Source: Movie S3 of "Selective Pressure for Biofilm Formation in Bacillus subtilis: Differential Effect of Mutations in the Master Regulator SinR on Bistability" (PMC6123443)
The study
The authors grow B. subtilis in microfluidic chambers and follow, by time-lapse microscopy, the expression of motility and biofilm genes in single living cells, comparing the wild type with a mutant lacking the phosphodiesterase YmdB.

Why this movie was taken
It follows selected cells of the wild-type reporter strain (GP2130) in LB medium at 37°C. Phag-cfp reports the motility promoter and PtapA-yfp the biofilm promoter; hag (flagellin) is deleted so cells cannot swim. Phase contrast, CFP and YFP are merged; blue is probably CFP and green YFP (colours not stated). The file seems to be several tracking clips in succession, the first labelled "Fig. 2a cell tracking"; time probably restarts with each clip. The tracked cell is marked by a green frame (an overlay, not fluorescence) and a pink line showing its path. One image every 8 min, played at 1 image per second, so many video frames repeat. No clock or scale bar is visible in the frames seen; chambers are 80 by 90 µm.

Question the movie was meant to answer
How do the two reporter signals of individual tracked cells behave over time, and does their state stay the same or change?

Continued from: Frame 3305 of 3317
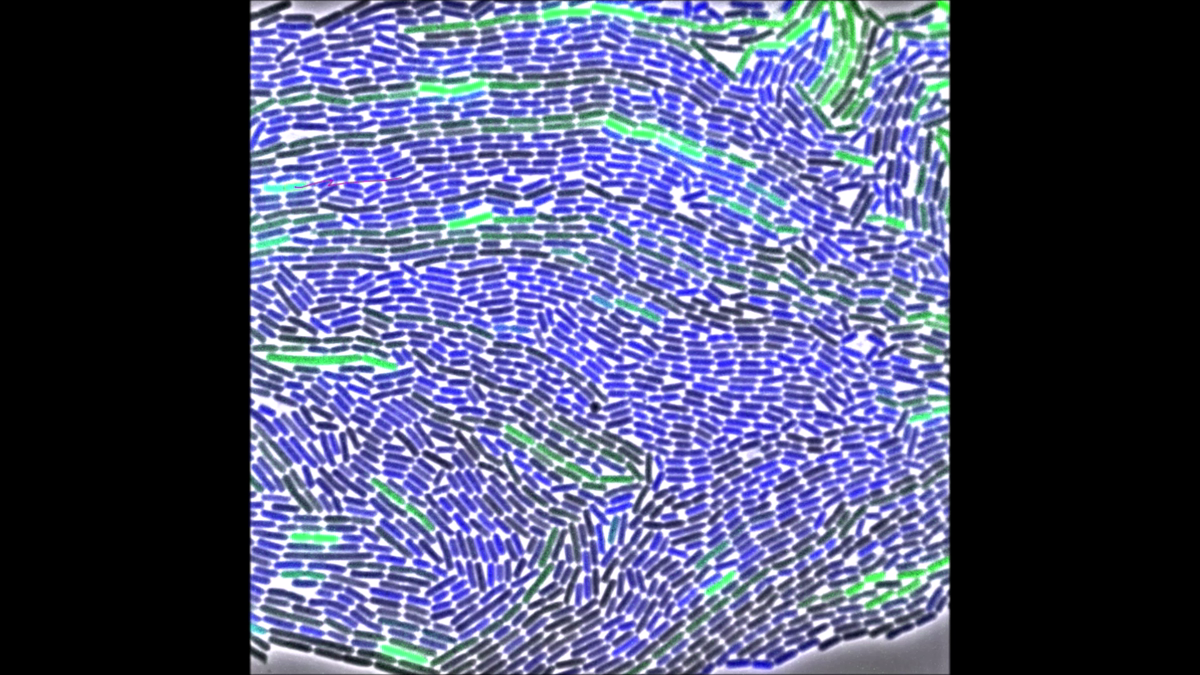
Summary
SinR normally represses the *tapA* matrix operon, while SigD drives *hag*. In other work, SinI and SlrR relieve SinR, and SlrR feedback stabilises the matrix state. Here, growing cells with varied Phag signal entered the matrix state individually. Fig. 2a–d and 2f retell one growth history in one chamber, which Movie S1 shows in full. Its founders lacked visible PtapA, which then appeared in scattered rods (frames 1401–2192) and strengthened into bright files (505–981). Fig. 2f is the late stage (2843–3305), with Phag broadly higher, cells shorter and growth much slower. Fig. 2e (2206–2836) shows another field, where new matrix cells arose while older matrix files faded. PtapA needs YmdB: it covers about 8–13% of cell area in the later wild-type images of Movie S1, but at most 0.2% in the *ymdB* mutant of Movie S2. Images change every 30 video frames, so 30 frames are 8 min; Fig. 2b spans about 160 min and Fig. 2e about 168 min. Stable fluorescent protein blurs switching times, and the strongest PtapA signals reach the display ceiling.

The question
Largely answered for the tracked cells: individual states can persist or change, in several directions. The Fig. 2a lineage rose from weak to strong Phag without PtapA (1–361). The Fig. 2b lineage went from low in both to strong PtapA and held it (373–981). The Fig. 2c and 2d clips follow the same cell: a Phag-positive founder lost its signal within about 100 min, and Fig. 2c shows its lineage staying low in both to 192 min (to frame 1737). The Fig. 2e lineage went from Phag alone through mixed to strong PtapA while Phag faded (2206–2836). The Fig. 2f lineage gained strong PtapA yet kept its Phag level while doubling in length, so it probably expressed both (2881–3305). No tracked cell returned from matrix to motility. Frequencies remain open: these are five selected lineages from two fields.

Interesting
1. Former matrix files, especially in Fig. 2e (2388–2836), faded without clear Phag gain. *tapA* shutdown and motility onset may be separate steps, leaving cells low in both. Modelling of the SinI–SinR–SlrR module gives matrix expression in bursts that can span several cell cycles (PMC11187747), which would fit. I am moderately sure of the fading, less of the cause. Unstable reporters with a SlrR fusion, followed for more generations, would test this.

2. Phag was broadly high in short, slow-growing cells at frame 3305. Crowding or nutrient limitation may raise SigD activity, for example by relieving CodY repression of the motility operon (PMC13277317), or slower dilution may simply let CFP accumulate. I am fairly sure of the rise, unsure of its cause. Changing medium flow while measuring growth rate and promoter activity, with a constitutive CFP control, would separate these.

3. Cells within one file, probably kin, often differed in PtapA strength (505, 2388, 2843). Inheritance may set a state while SinR or SlrR levels fluctuate within it. I am confident of the differences but not of descent. Full lineage tracking with membrane staining and single-cell SinR and SlrR measurements would test this.

